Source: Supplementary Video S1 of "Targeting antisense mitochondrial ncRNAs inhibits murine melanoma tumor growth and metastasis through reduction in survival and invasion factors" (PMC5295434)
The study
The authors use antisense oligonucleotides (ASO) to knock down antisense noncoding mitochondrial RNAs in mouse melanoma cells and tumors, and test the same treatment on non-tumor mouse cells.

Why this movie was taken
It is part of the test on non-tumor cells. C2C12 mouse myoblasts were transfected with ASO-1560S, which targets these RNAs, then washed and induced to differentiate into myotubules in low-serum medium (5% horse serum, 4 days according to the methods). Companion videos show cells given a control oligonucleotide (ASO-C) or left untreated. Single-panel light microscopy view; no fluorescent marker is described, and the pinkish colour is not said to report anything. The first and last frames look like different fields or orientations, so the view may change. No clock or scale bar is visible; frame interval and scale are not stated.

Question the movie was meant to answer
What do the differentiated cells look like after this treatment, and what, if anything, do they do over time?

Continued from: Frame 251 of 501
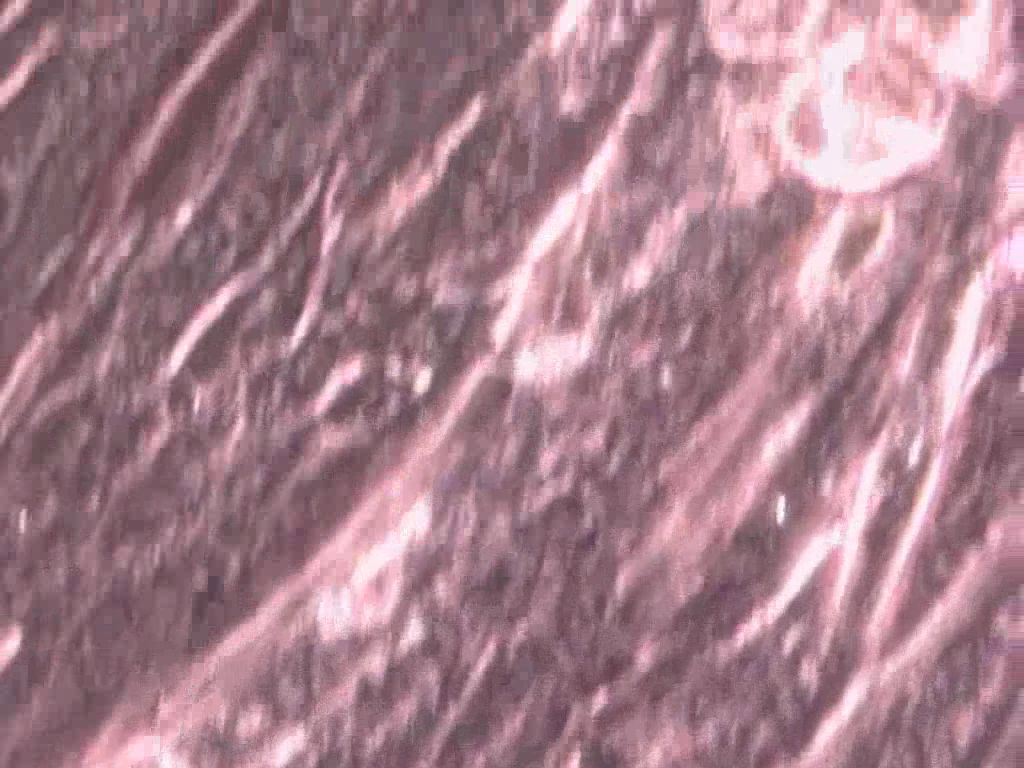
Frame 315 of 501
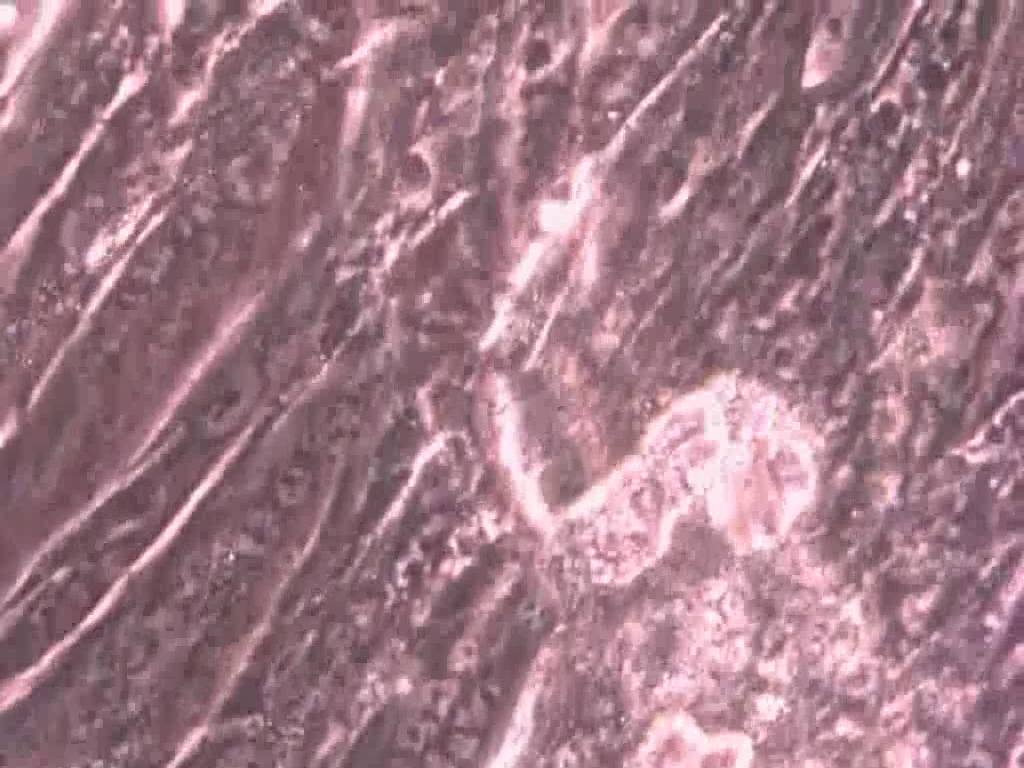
The muscle goes on beating, with about seven contractions at the same spacing of about nine frames; the last is partly hidden by a fast slide of the view. The active part now lies on the outer side of the granular zone. At each beat that tissue is pulled along the line of its fibres, with a milder pull on the lobed mass beside it, while the broad flat bands on the opposite side hardly move. Contraction is therefore uneven: some areas shorten strongly, and others are quiet or only dragged.

The sharper view adds support for fusion. Broad, flat bands between the bright-edged fibres contain many round profiles with central dots, some in rows, as nuclei with nucleoli would look in wide myotubes, though cell borders cannot be traced. These nucleus-rich bands are among the least mobile parts of the field.

The lobed mass resolves into separate rounded bodies with internal compartments, and another lies farther along, joined to a bright, V-shaped strand. These are probably vacuolated or clustered cells, or myotubes that lost anchorage and retracted; in other work, contracting C2C12 myotubes often detach from ordinary dishes after about a week (PMC6555731). Granular material without clear fibres fills the space between them, so this disrupted zone is larger than a single mass, yet aligned cells flank it. None of the bodies swells or bursts while in view, and nothing here ties them to ASO-1560S.

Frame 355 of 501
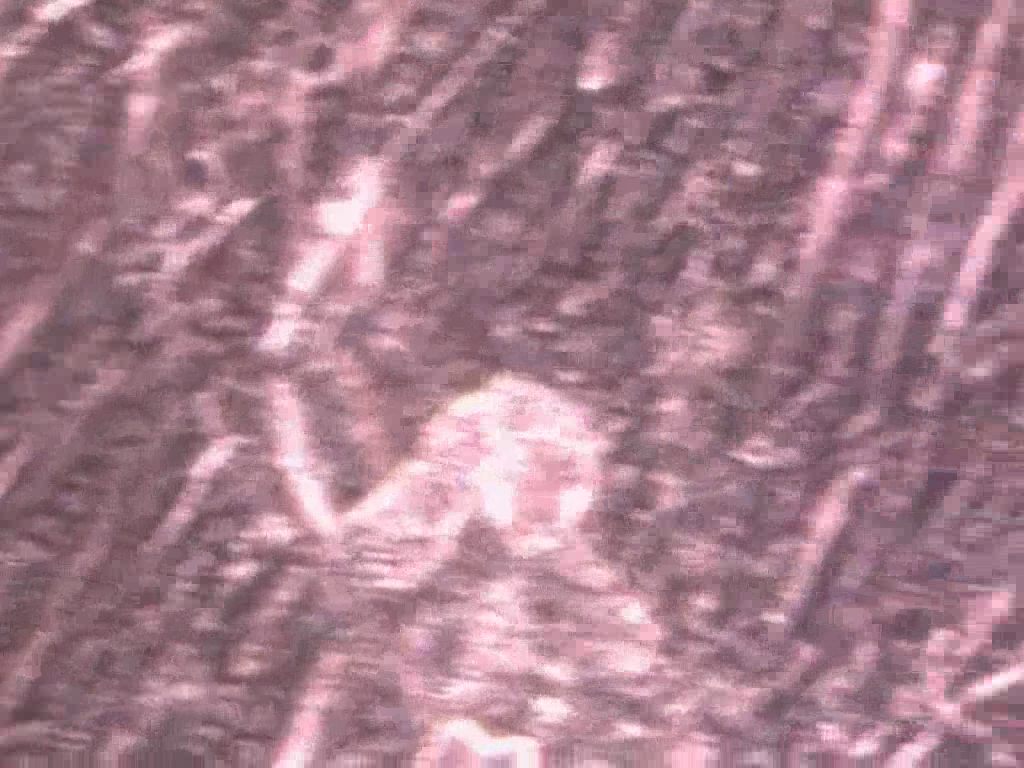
The disrupted zone is being tugged by contracting muscle. While the view is nearly still, four beats pass, and a fifth coincides with the sideways sweep. At each one the vacuole-like mass and the upper part of the strand are pulled up and across, about twice as far as the bend of the V, while fibres on the opposite side move less than a fifth as far. Everything then recoils. The pull grows toward the mass and the tissue beyond it, so the bend probably lies close to a firm attachment and the contractile force comes from the far side.

The strand and mass are therefore not slack debris: they carry load and spring back, beat after beat. Whether the mass shortens itself or is only dragged cannot be told. Its compartments do not visibly swell or burst, although the hold lasts only about a second at ordinary video speed, too brief to exclude slow death.

The view then sweeps sideways and smears the cells. It brings in long, straight, steeply oriented fibres beyond the granular area, so elongated cells persist on that side too. That again suggests patchy disruption of unknown cause.

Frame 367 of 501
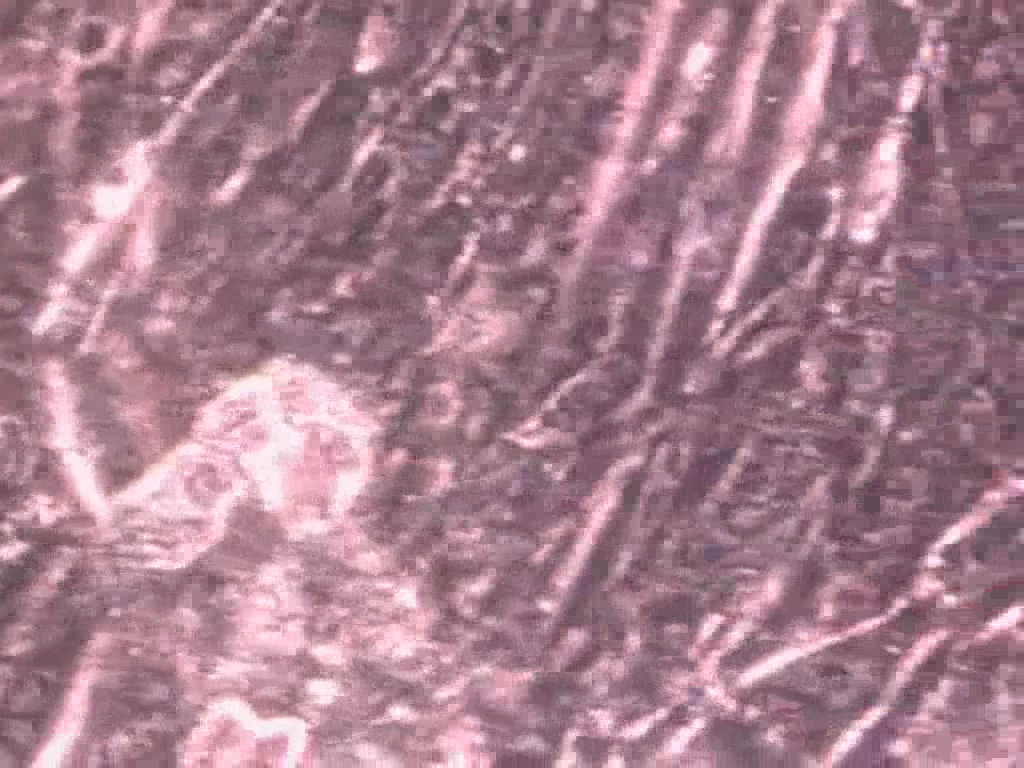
The muscle relaxes from one beat at the start of this interval and contracts once more midway. The fast slide of the view partly masks that second beat, but the steep fibres and the mass shift relative to the rest of the field and partly return in the last frames, at the time the steady rhythm predicts. The brief softening midway is image blur, since the same structures return unchanged.

The sharper view refines the strand: a narrow gap separates its upper and lower segments, so it may be two cells, or a broken myotube, rather than one continuous strand as I assumed. The arm joining the lower segment to the mass holds a round, rimmed profile with a dark centre. If this is a nucleus, the mass is cellular and more likely a retracted or rounded myotube than debris, but a vacuole would look similar.

Beyond the mass, steep fibres converge, and others cross or branch at a shallower angle. Differently aligned groups of cells therefore probably meet here, a common feature of dense C2C12 cultures.

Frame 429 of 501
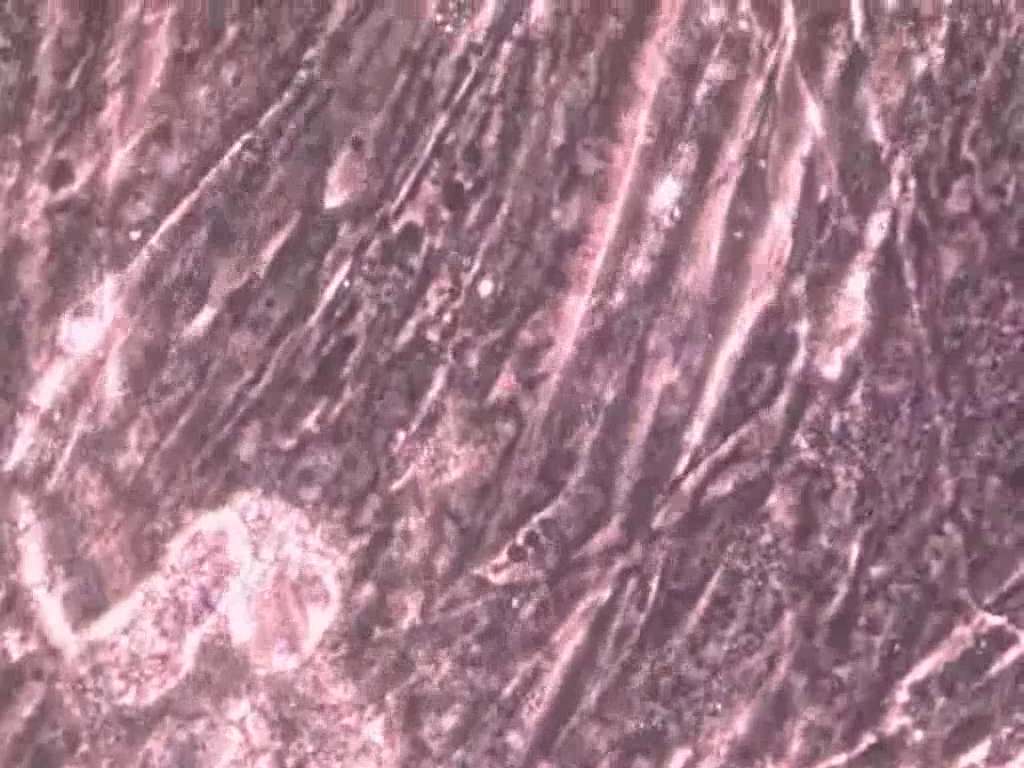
The steep muscle fibres are the strongest contractors yet in this part of the culture. Seven beats pass, most with the view held still, about nine frames apart. At each one the steep fibres and the Y-shaped junction jump along and across their axis within one or two frames, by roughly a quarter of a nucleus width, and relax over about four. The vacuole-like mass is pulled a bit more than half as far, the bend of the strand only about a third as far, and cells beyond the steep fibres barely move. This steep falloff on one side marks the edge of a contracting group; on the other side the mass and strand are dragged by it.

The arm of the mass carries its ring-shaped profile and many smaller granules back and forth with each beat, and the larger rounded compartment neither swells nor bursts. Granule-filled contents with one nucleus-like ring favour a vacuolated or retracted cell that withstands repeated pulling for now, though its viability is unknown.

The slide of the view follows the steep fibres farther along. Several narrow toward the shared junction, and slender cells lie tightly parallel between them and the mass. Because these cells move together at each beat, they are mechanically linked, but crossing cells would be linked as well as fused ones. Beating, aligned muscle therefore continues right beside the damage-like material.

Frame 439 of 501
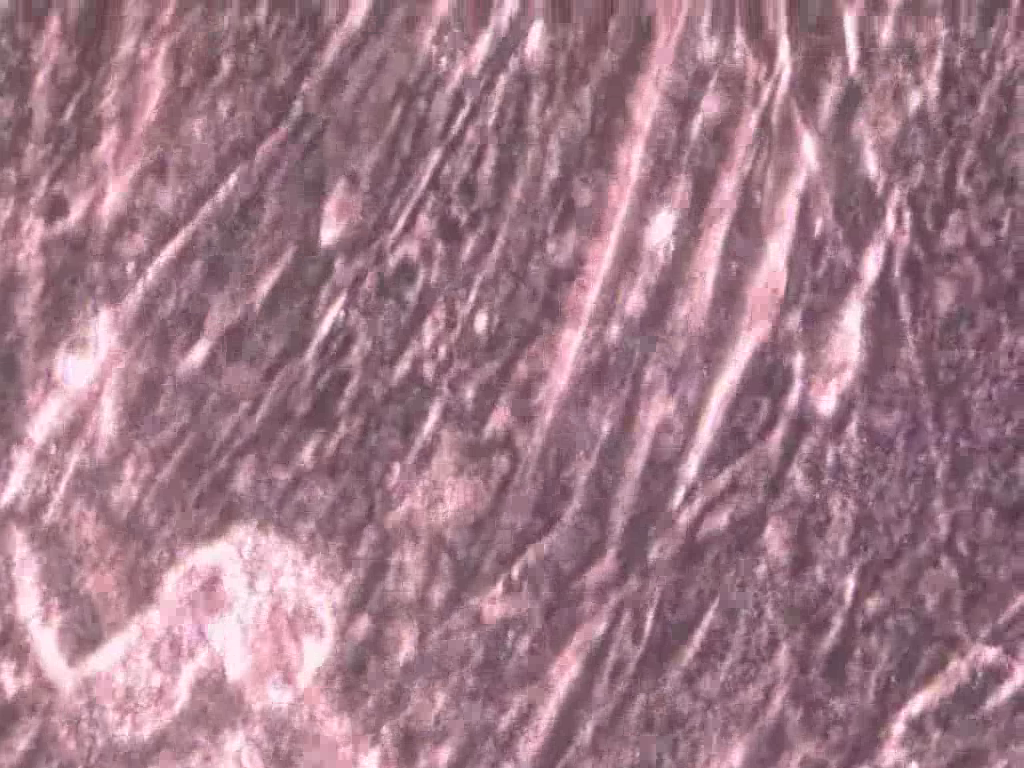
The muscle relaxes from the last beat, rests for a few frames, and then contracts again just before the end. At that beat the steep fibres and the cells beside their Y-shaped junction are pulled farther than the strand and the cells outside the group, so the movement is uneven, as muscle shortening should be. A common slide of the view is added around it. The interval between this beat and the previous one is about ten frames, close to the established rhythm.

Between the beats, a small bright-edged cell beside the junction holds two dark, round profiles. They are probably vacuoles or condensed bodies, since they lack the central dots of the nucleus-like profiles seen elsewhere. They are carried along by the beat intact, and fade only as the image softens, so this is not evidence of a cell bursting. The mass likewise keeps its outline and shows no active swelling or collapse.

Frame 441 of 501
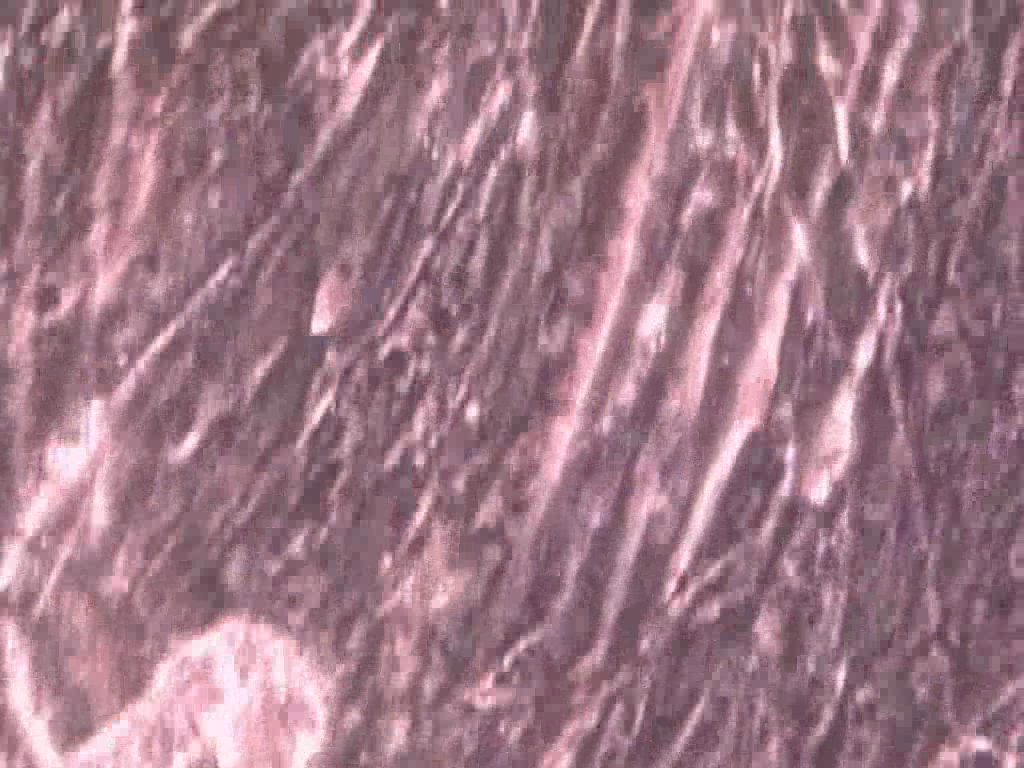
No new beat can be made out in these two frames, which is expected, because they are far shorter than the roughly nine frames between contractions and the last beat has only just relaxed. The long fibres, the small tapered cell among them and the vacuole-like mass are all carried along together, roughly along the fibre axis, as the view slides. The apparent stretching and loss of granules midway is motion smear, since the fibre edges and the small cell return with the same shapes.

The slide shows a little more of the steep fibres, which continue past the previous edge of the view as long, attached cells running close together. The contractile group therefore probably extends farther from the disrupted zone, though whether these fibres are fused myotubes or bundled single cells is still unclear.

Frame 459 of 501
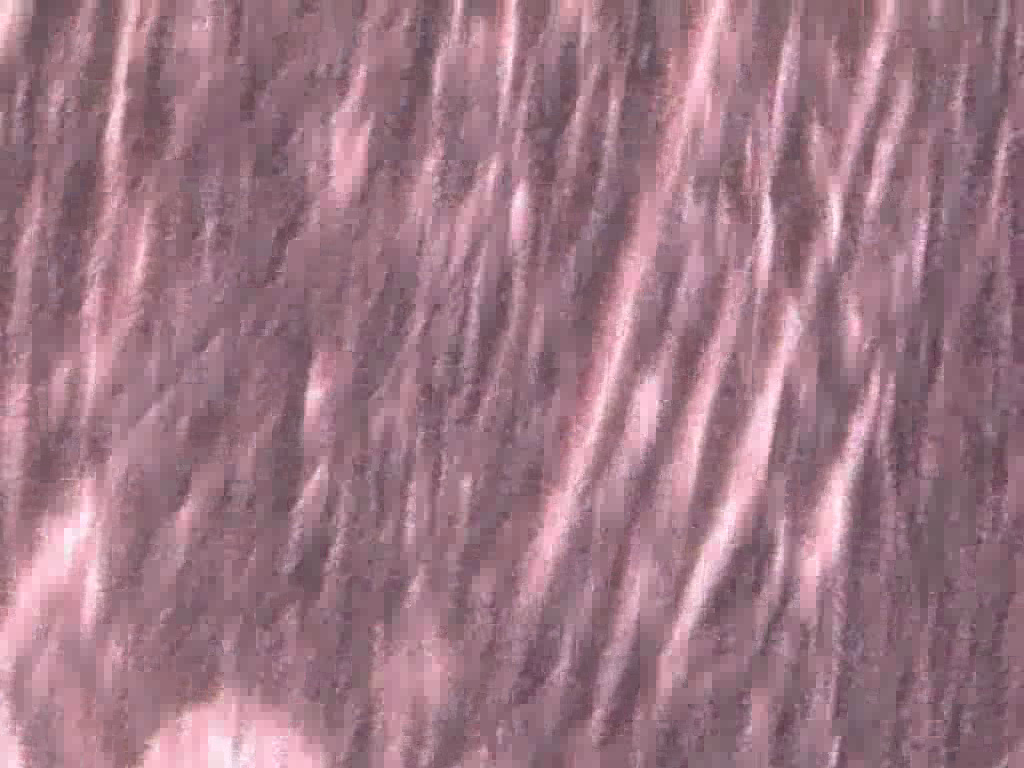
The muscle contracts twice here, once in each of the two brief holds, about nine frames apart. At each beat the long steep fibre and the tissue next to it are pulled up along their length and recoil, while cells well to either side of the group hardly move. The step between the holds, which moves every cell equally, and the closing smear along the fibre axis are movements of the view.

When the image sharpens, one long fibre shows a smooth bulge partway along. It is carried along as the group beats, less far than the long fibre, and stays at the same place along its cell. It is probably where a nucleus or packed organelles thicken the cell, not a travelling wave of contraction. Fine bright granules gather around some neighbouring tapered cells, fitting vesicles or debris. A small bright-edged cell at the fibres' lower ends, probably the one described earlier, still holds its dark round profiles, supporting the view that they had faded only through blur. Granule-rich cells and beating, intact-looking fibres thus lie side by side.

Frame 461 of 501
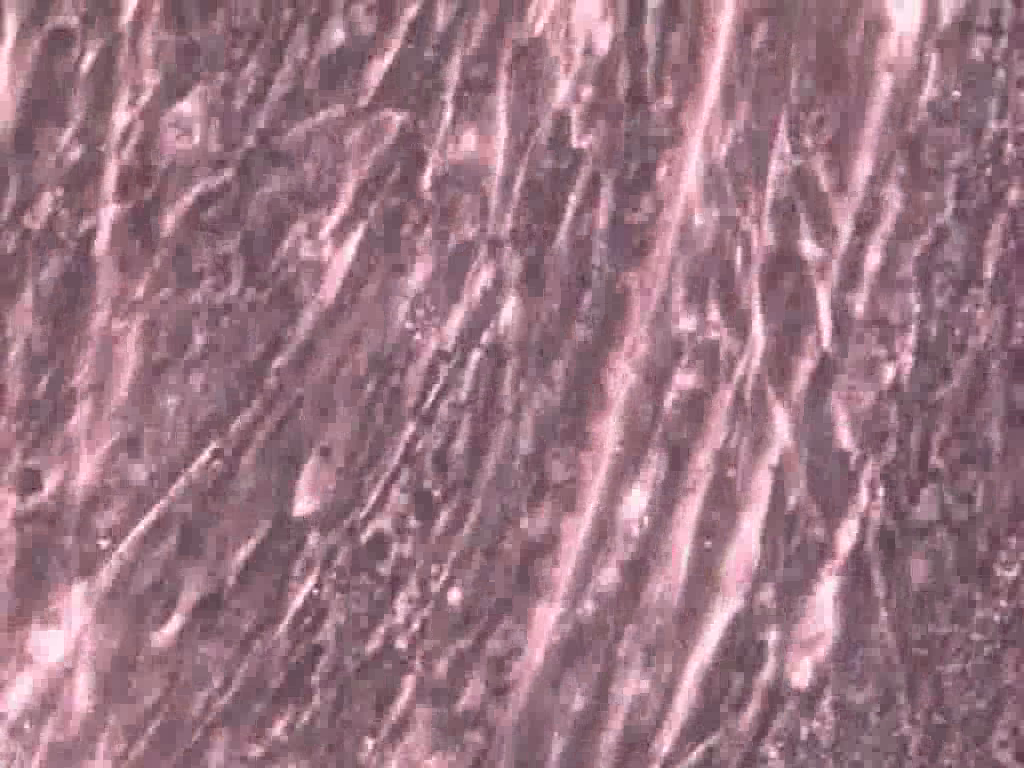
The muscle is between beats. These two frames fall late in the rest after the last contraction, so no shortening is expected or seen; the steep fibres, the bulged fibre and the tapered cell beside it are carried together as the view slides, and the cells look crisper only because the motion smear clears.

The sharper view shows how these cells meet. The bulged fibre narrows above its swelling to a tip touched by slender processes, which cross and branch around darker, diamond-shaped spaces. The bulge is therefore probably the thick body of a spindle-shaped cell or the end of a myotube, with its nucleus or packed organelles there. Such tip contacts could allow fusion, and would in any case pass on the pull of a contracting neighbour, but crossing cells would look the same.

On the other side of the longest fibre, thinner cells run at a shallower angle among bright granules, again suggesting that differently aligned groups meet. The elongated cells remain attached beside this granular material, whose cause is still unresolved.

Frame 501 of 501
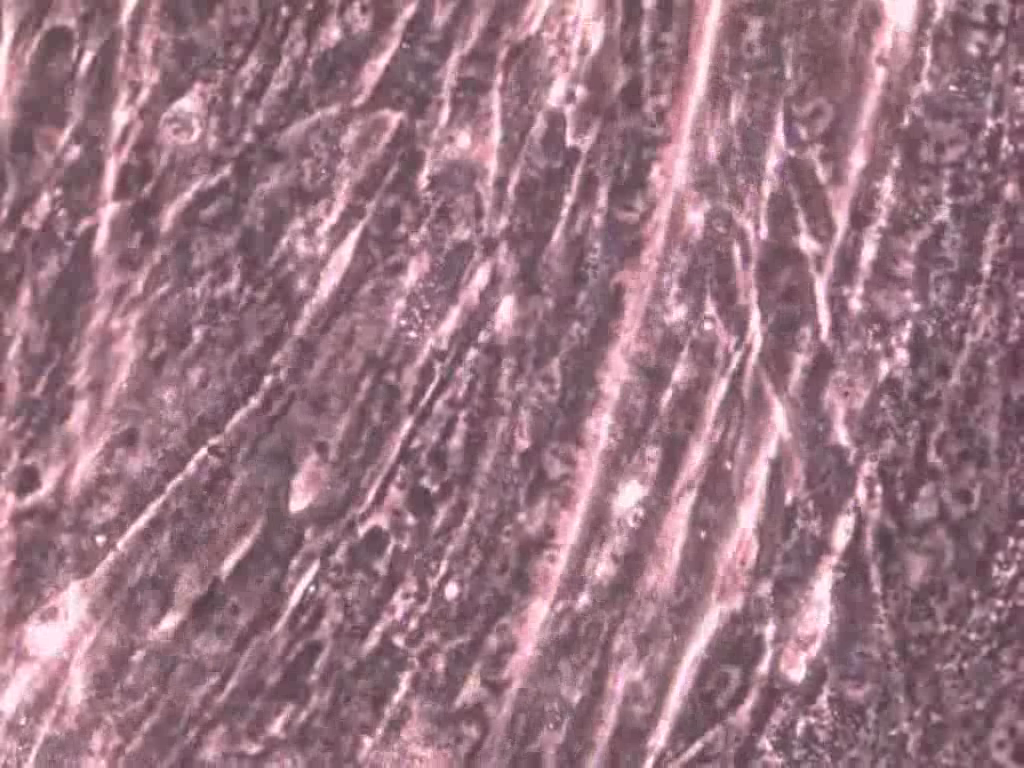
The myotubes beat to the very end: five contractions in this hold, the last just reaching its peak as the movie stops. Each time the long fibre and its parallel neighbours jump along and across their axis in one or two frames, by up to about a quarter of a nucleus width. The tapered cells beside them are pulled about half as far, and cells on the far side of the field do not move. They relax within about four frames and rest until the next beat, about nine frames after the last. All moving parts start together to within about one frame, so this group acts as one mechanical unit, whether by shared excitation or by pulling on one another.

The clearer image shows a small oval, granular area within the bulged fibre, which fits a thickening around a nucleus or packed organelles. Round, bright-rimmed profiles lie in the flatter, darker areas beside the fibres, resembling nuclei in broad myotubes, though cell borders and striations still cannot be made out.

Overall, the culture contains many elongated, attached cells, probably including fused myotubes, that contract rhythmically, with local rounded or granular material that shows no progressive damage while in view. If this is the ASO-1560S culture, its cells survived, differentiated and became functional muscle after treatment.

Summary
C2C12 myoblasts normally respond to low serum by leaving the cell cycle, aligning and fusing into multinucleated myotubes, which assemble sarcomeres and may contract. Frame 1 already shows a dense sheet of elongated, attached cells, so differentiation preceded the movie, which surveys its outcome as the view moves. The main event is rhythmic contraction, from frame 2 to frame 500. Fibres shorten in one or two frames, relax over about four, and beat again about nine frames after the last beat; some 55 beats fit in the movie. They are plainest when the view is still (frames 1–38, 164–227, 371–407 and 463–501). Fibre ends converge on a still middle (frames 1–38), or one band jumps while cells beside it stay put (frames 174, 380 and 491), so this is not movement of the view. Rows or clusters of nucleus-like profiles (frames 1, 85, before the sweep at 145, and by 315) suggest fused myotubes. Bright rounded masses and granular patches appear from frame 47 onward; several are tugged at each beat and recoil, but none visibly swells, bursts or detaches. The frame interval is unstated; at ordinary video speed of 30 frames a second the rate is about three beats per second.

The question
The movie answers it. After the treatment, if this is indeed the ASO-1560S video, the culture contains long, attached, largely aligned cells, probably including myotubes, and they contract regularly in every region visited. The companion movies of control-oligonucleotide and untreated cultures also show local rhythmic twitching, about every ten frames where measured, and similar bright rounded masses. Myotubes therefore probably survive, differentiate and become contractile after the treatment much as without it. Equality of rate, strength or number of beating myotubes cannot be judged from one moving field per condition with unknown scale and frame interval, and the movie does not show whether the target RNAs were knocked down.

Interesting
First, the moving parts of a field start each beat within a frame or two of one another, and the rhythm carries on as the view moves to new regions (frames 138, 155 and 174). Shared electrical excitation, mechanical pulling through the sheet, or an undescribed external stimulus could explain it. I am confident of the timing, but not of the cause. Calcium imaging with blebbistatin to stop shortening would show whether excitation is shared, and a gap-junction blocker or tetrodotoxin would show how.

Second, vacuole-like masses and a bent strand lie among beating fibres and are dragged by them (frames 337 and 390). They could be myotubes that lost anchorage through repeated contraction, as happens in other C2C12 cultures (PMC6555731), or dying cells. I am confident they are under load, but unsure of their origin. Staining for myosin heavy chain, cleaved caspase-3 and membrane integrity, with counts against both controls, would separate these.

Third, nucleus-like profiles occur both clustered and in rows (rows in frames 1 and 85, a cluster before the sweep at 145), and the flat nucleus-rich bands seen by frame 315 barely move while the tissue beyond the granular zone beats (frames 282–300). These may be successive stages of nuclear positioning, or myotubes at different stages of maturity. I am moderately confident that they are nuclei, but the sequence is a guess. Labelled nuclei and sarcomeres, followed for days, would test it.

